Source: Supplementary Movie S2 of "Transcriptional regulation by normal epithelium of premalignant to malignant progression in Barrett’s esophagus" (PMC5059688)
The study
The authors grow normal human esophageal epithelial cells (EPC-2, hTERT-immortalized squamous keratinocytes) and high-grade dysplastic Barrett's cells (CP-D), separately or mixed, and compare gene expression, proliferation and motility to learn whether each cell type affects the other.

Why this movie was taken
It is the representative recording of EPC-2 cells in mono-culture, untreated, the reference for the mixed culture; companion movies show CP-D alone and the two types together. EPC-2 cells stably express the red fluorescent protein FP635 (red); nuclei are stained with Hoechst 33342 (blue). The colour assignment is inferred from the methods, as the movie caption does not state it. Single panel, fluorescence microscopy with a 20x objective, after about 24 h of growth. 13 frames, one every 5 min for 1 h; the clock printed in the frames runs from 0 to 60 min. Scale bar 50 µm.

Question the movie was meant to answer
How do EPC-2 cells move over one hour when grown without the other cell type, in terms of speed, net displacement and directionality?

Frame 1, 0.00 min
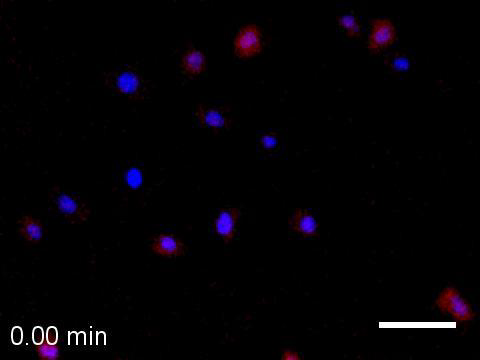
These are EPC-2 cells, squamous keratinocytes from the basal, proliferative type of esophageal epithelium, kept dividing by telomerase. In intact epithelium, desmosomes and E-cadherin junctions hold such cells in a sheet. When sparse, keratinocytes generally crawl singly: actin polymerization pushes out a lamellipodium, integrins grip the substrate, and myosin II contraction pulls the rear and the nucleus forward. Hoechst marks each nucleus, the best handle for tracking here, while FP635 reports the cell body. The hour ahead tests how fast and how persistently these cells move without dysplastic CP-D neighbours, the baseline for the mixed culture.

About 24 h after plating, the culture is still sparse. Roughly 17 cells are in view, most a few cell widths apart, so few can be steered or restrained by contact; only a loose trio in one corner comes close. The nuclei are mostly smooth ovals, with no mitotic figures evident. FP635 varies widely, from full cell bodies to almost nothing around some nuclei. Unequal transgene expression probably explains much of this, though thinly spread cytoplasm would also look dim. Some bodies are elongated or extend further to one side of the nucleus, which could reflect front–rear polarity, but thin lamellipodia are not resolved and one frame cannot show who is moving.

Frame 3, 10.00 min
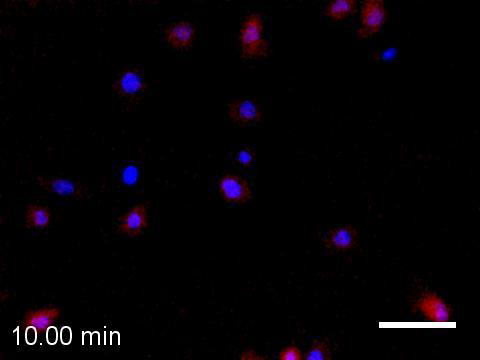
The sparse EPC-2 cells are migrating independently, and their motility varies widely. Against the scale bar, several isolated nuclei travel about 18–27 µm in 10 min, roughly 2 µm/min, which is brisk for an epithelial cell. Two others shift only 2–3 µm, so stage drift cannot explain the movement. The fast cells head several ways, which argues against a strong shared guidance cue, but about ten of thirteen moving cells gain ground toward the same side of the field, so a weak bias is not excluded. Most hold a similar course over both 5-min steps. Each probably keeps one dominant actin-rich front, sustained by local Rac activity and rear myosin contraction. The near-stationary two may lack a stable front or adhere more firmly.

In at least two fast cells, most visible FP635 trails the nucleus, so the brighter extension marks the rear bulk and the leading lamella is probably too thin to see. The loose trio advances in roughly parallel directions; coordination through contact is possible but unproven. A small, dim cell and a larger neighbour converge without visibly touching.

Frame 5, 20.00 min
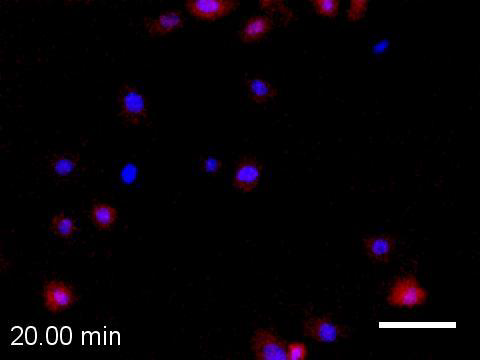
The EPC-2 cells keep crawling as individuals, and a near-encounter now shows how briefly these neighbours can meet. The small dim cell and its larger neighbour close to about 14 µm between nuclei at 15 min, their bodies meeting, then are about 24 µm apart at 20 min. The small cell keeps its heading at about 2 µm/min; the larger one, already curving before they met, turns only about 20° more. Contact inhibition of locomotion could contribute to that turn, but chance passing fits as well; no lasting junction forms, and E-cadherin adhesion probably needs longer contact.

One of the two near-stationary cells has switched to crawling: its nucleus covers about 13 µm after only 2–3 µm in the first 10 min, and more FP635 shows around it. It has probably established a front, so its pause was a reversible state. The other, compact and FP635-poor, shifts only about 1 µm and may be firmly attached or nonviable.

Elsewhere persistence holds: one isolated cell covers about 26 µm in 10 min on a nearly straight course, and several others about 13–22 µm. In one bright cell the FP635 bulk lay ahead of the nucleus on its subsequent path, so the earlier reading of that extension as the rear is not general. A larger cell entering the field now abuts a small bright one, offering another contact test.

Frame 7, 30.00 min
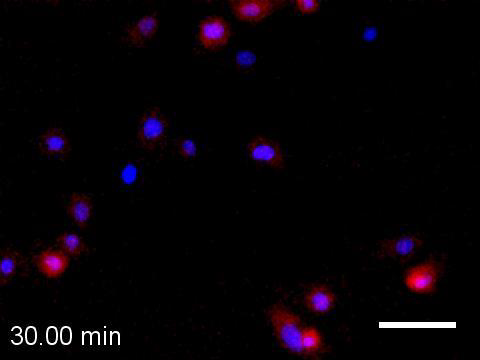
The EPC-2 cells are still crawling briskly, but neighbours do not all respond to contact the same way. One bright cell repolarizes. It had been crawling with FP635-filled cytoplasm ahead of its nucleus; at 25 min, as its body comes up against a neighbour about 26 µm away between nuclei, its nucleus slows to about 6 µm per step and its cytoplasm stretches out to another side. By 30 min the nucleus has moved about 12 µm that way and the body has rounded up, a turn of roughly 120° from its course at 20 min. A new protrusion followed by myosin-driven retraction of the old front would explain this, and contact inhibition of locomotion could have triggered it, though a spontaneous turn is possible.

The large cell and the small bright one instead stay abutted for all 10 min, nuclei about 10–14 µm apart, and travel in nearly the same direction. Early cadherin adhesion could couple them, as could pushing, or the small cell being carried along where it overlaps the large one's cytoplasm. At the opposite edge, one cell touches a neighbour at 25 min and by 30 min has met another bright cell.

Most tracked nuclei move about 12–22 µm. One FP635-poor nucleus travels about 11 µm, so weak reporter does not imply death; the stationary one remains fixed.

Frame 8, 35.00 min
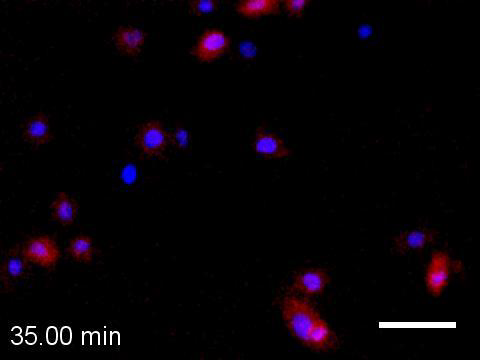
The EPC-2 cells are breaking some contacts and making others while still crawling, so touching a neighbour does not generally stop them. The bright cell near the field edge and the smaller cell that met it have parted within 5 min, nuclei going from about 18 to 28 µm apart in nearly opposite directions. The response is one-sided: the smaller cell turns by nearly 60° while the bright cell barely changes course. Contact inhibition of locomotion in the smaller cell, with Rac-driven protrusion suppressed at the contact and a new front formed elsewhere, would fit, but so would passing by. The bright cell now meets a cell that has just entered from the field edge, and the small dim cell touches the larger central one, nuclei about 19 µm apart.

By contrast, the large and small abutted cells stay about 10 µm apart between nuclei and move together about 9–10 µm, strengthening the case for adhesion without excluding pushing or carriage. A third cell crawling ahead of them touches the large one's upper flank.

Most other nuclei move about 4–15 µm, while the compact FP635-poor one stays fixed. The bright cell that reversed advances about 11 µm and is narrow along its direction of travel; an FP635 patch ahead is probably protruded cytoplasm joined by a thin, unresolved lamella, though a shed fragment is possible.

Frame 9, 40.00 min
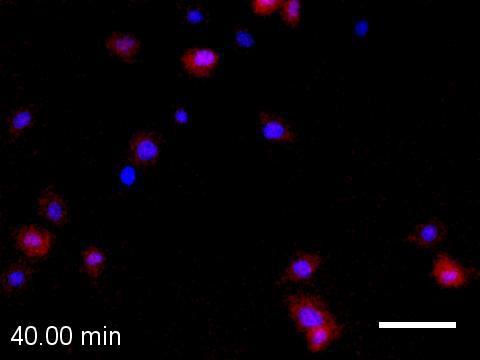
The EPC-2 cells are mostly separating from brief contacts while keeping up their crawl. The bright cell and the newcomer it met at 35 min part within 5 min, their nuclei going from about 19 to 27 µm apart in nearly opposite directions. Again the bright cell holds its course while its partner turns away, by about 70°; it then comes up against another neighbour, about 24 µm away, which is heading the same way. The larger central cell and its small neighbour likewise separate from about 19 to 32 µm. Parting is therefore common, but with one partner often unturned and no front seen collapsing, chance passing explains it about as well as contact inhibition of locomotion. The central cell now reaches the fixed, FP635-poor nucleus, which shifts only about 1 µm.

The abutted pair stays together, but the large cell's nucleus advances about 7 µm and the small one's about 2–3 µm, so they shift around each other. That suggests a flexible contact and weakens the case for rigid coupling.

The narrow bright cell broadens as its nucleus moves about 7 µm toward the former FP635 patch. FP635 now continues from body to tip, favouring a protrusion over a shed fragment. Most other nuclei move about 3–14 µm.

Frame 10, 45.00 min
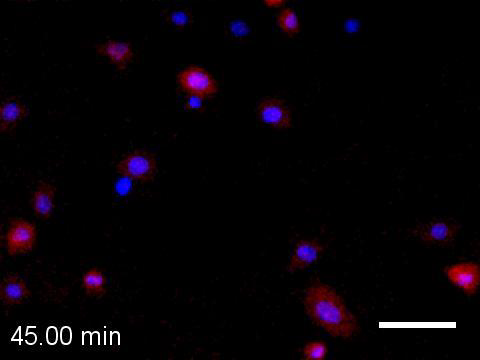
The EPC-2 cells' longest contact has broken, so even 20 minutes or more of touching does not bind these neighbours permanently. The large and small abutted cells part from about 13 to 27 µm between nuclei, moving roughly 12 and 10 µm on diverging courses. The large cell, now clear of its neighbour, is about twice as long as wide and moves more across its long axis than along it, as a keratinocyte with a broad lateral front would. Any cadherin junction was probably immature and gave way to traction from two independently crawling cells.

The central cell presses on, advancing about 12 µm, and the previously fixed, FP635-poor nucleus now shifts about 7 µm in nearly the same direction. That timing suggests it was pushed rather than began crawling, and weakens the idea that it is firmly anchored; it does not settle viability. Cells elsewhere head in different directions, so drift is not the cause.

The small dim cell meets a new partner: it and a bright cell converge to about 14 µm, bodies touching. Most other nuclei move about 6–13 µm, so speed is sustained.

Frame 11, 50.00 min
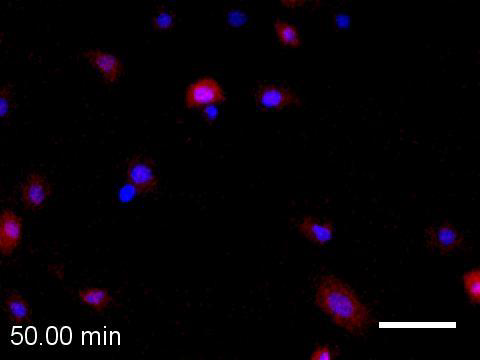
The EPC-2 cells keep up their crawl, and two touching pairs now travel as units. The bright cell and small dim cell remain about 12 µm apart between nuclei while moving roughly 10 and 12 µm in broadly the same direction, the small one shifting around its partner's edge. A short-lived adhesion could couple them, though parallel crawling would look similar.

The central cell and the compact FP635-poor nucleus advance about 6 and 5 µm on nearly identical headings. Because that heading is oblique to the line joining them, the simple pushing proposed at 45 min now explains less; the compact cell is probably being dragged along by adhesion, although its own crawling is not excluded.

The formerly abutted large and small cells continue apart, to about 35 µm, so their release was not a momentary fluctuation. Elsewhere nuclei move about 6–16 µm. The fastest nucleus looks notched, possibly deformed by the cell's contractile forces; its visible FP635 lies mainly to one side of its path rather than behind it.

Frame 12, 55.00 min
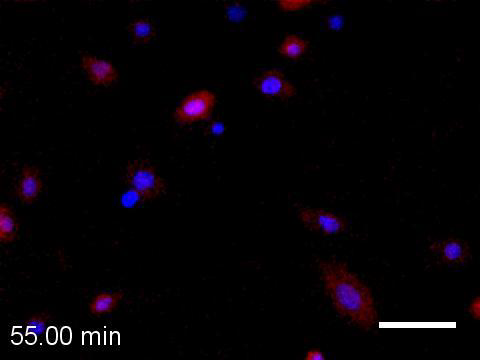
The EPC-2 cells show two contact outcomes side by side: one pair lets go while another stays coupled. The bright cell and its small dim partner move about 10 and 12 µm on diverging courses, their nuclei parting from about 12 to 20 µm and a gap opening between the visible bodies. The parallel travel at 50 min therefore reflected at most a transient bond, with each cell's own traction probably prevailing.

The central cell and the compact, FP635-poor nucleus each advance about 4 µm on nearly the same heading and stay about 15 µm apart. That strengthens the case for a mechanical link, probably adhesion, though the central cell is slower than most free neighbours, as a load or simply weaker polarity would produce.

Other nuclei move about 3–16 µm. The notched nucleus advances about 8 µm and is now a tapered oval, fitting a reversible deformation. Its cell's FP635 stretches out to one side, roughly at right angles to its path, so this is a lateral extension of the body rather than a rear being pulled along. In other work, human keratinocytes crawl in just such a D shape, with a broad lamellipodium in front [PMC7067805].

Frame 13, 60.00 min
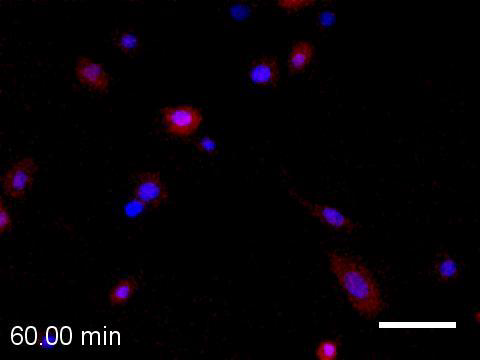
The EPC-2 cells end the hour as they began, crawling mostly as individuals: free nuclei advance about 5–15 µm in this interval, with one near the field edge moving only 2–3 µm, and their headings still differ. The bright cell and small dim cell, moving about 11 and 12 µm, drift from about 20 to 24 µm apart, so their release held, although they now travel roughly the same way.

The central cell and compact, FP635-poor cell advance about 8 and 7 µm together, still about 15 µm apart. Because they sped up as a pair, adhesion looks more likely, and heavy drag on the central cell less so.

The formerly notched cell slows to about 5 µm and becomes a spindle, with a thin FP635 process reaching about 30 µm from its nucleus. The process runs nearly perpendicular to the cell's path, so it is a side arm rather than a tail. A flank that stayed attached as the cell moved on could be drawn out like this, but it extends beyond the previously visible body, so a new lateral protrusion is possible. The large cell also moves across its long axis.

For the baseline, sparse EPC-2 cells average about 1.7 µm/min, with most steps between 0.8 and 2.5 µm/min, and in most contacts show no lasting cohesion.

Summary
Sparse EPC-2 keratinocytes crawl mainly as individuals. From other work, each probably advances by actin-driven protrusion, integrin grip and myosin II retraction, none of which is labelled here. Most cells hold a course between steps, but headings differ between cells; a weak bias toward one side of the field in the first 15 min fades to what chance would give. One near-stationary cell starts crawling between 10 and 20 min, and one bright cell turns by about 120° between 20 and 30 min as it meets a neighbour. Contacts have different outcomes. One large–small pair stays abutted from 20 to 40 min and parts by 45 min. A bright cell near the field edge meets two smaller cells at 30 and 35 min and parts from each within 5 min, holding its own course while they turn. The small FP635-dim cell joins a bright neighbour at 45–50 min and is free by 55 min. Such release suggests weak or immature junctions. The exception is a compact, FP635-poor cell. It is almost fixed until 40 min, then travels beside the central cell through 60 min, probably through adhesion. No division is evident, and the free cells show no general slowing.

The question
EPC-2 nuclei move at about 1.7 µm/min on average (most steps 0.8–2.5 µm/min), steady over the hour. Other work sorted single human epidermal keratinocytes into slow and fast at 0.65 µm/min [PMC7067805], so this is brisk. Eleven cells can be followed for all 13 frames. Their net displacement is about 20–105 µm (median about 70): the compact cell ends about 20 µm from its start, the small dim cell about 40 µm, and one cell on the opposite side of the field about 95 µm. Net distance over path ranges from 0.31, in the small cell that doubles back after 40 min, to 0.95, with a median near 0.76; the far cell scores 0.80. Sampling at 5 min still overestimates straightness. Persistence is therefore individual, without a lasting population direction. The movie answers this for one field; fast cells leaving it bias complete tracks toward slower or turning cells. Measured the same way, nuclei move about 0.5 µm/min in the companion CP-D movie, and FP635-marked cells about 1.1 µm/min in the mixed culture. With one field each, that cannot show an effect of CP-D.

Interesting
1. Two cells crawl broadside. The large, elongated cell moves roughly 60–80° from its long axis from 40 to 60 min, and the spindle cell does so after 45 min, so its thin FP635 process lies to its side. In other work, migrating human keratinocytes take a D shape with a broad front and can elongate perpendicular to their movement [PMC7067805], so this may be the cell type's normal polarity. The field as a whole shows no clear preference. Confidence is high for the geometry of these two and low for the cause. Lifeact imaging every 10–20 s would locate the fronts.

2. The compact, FP635-poor cell moves only once the central cell reaches it, then matches its path. It could be a passive cell, perhaps dying, towed by adhesion. Confidence is moderate for coupling and low for viability. A viability dye, E-cadherin imaging and laser severing of the contact would test this.

3. Contact has no detectable average effect on steering. Nuclei within about 26 µm of a neighbour turn by a median of about 21° at the next step, against 17° for more isolated ones, a difference that chance explains. Individual turns at contact could still be contact inhibition of locomotion, and contacts lasting from about 5 min to over 20 min might depend on geometry or adhesion level. Confidence is low with so few events. Scoring many collisions, with and without E-cadherin blockade, against simulated chance passing would test it.

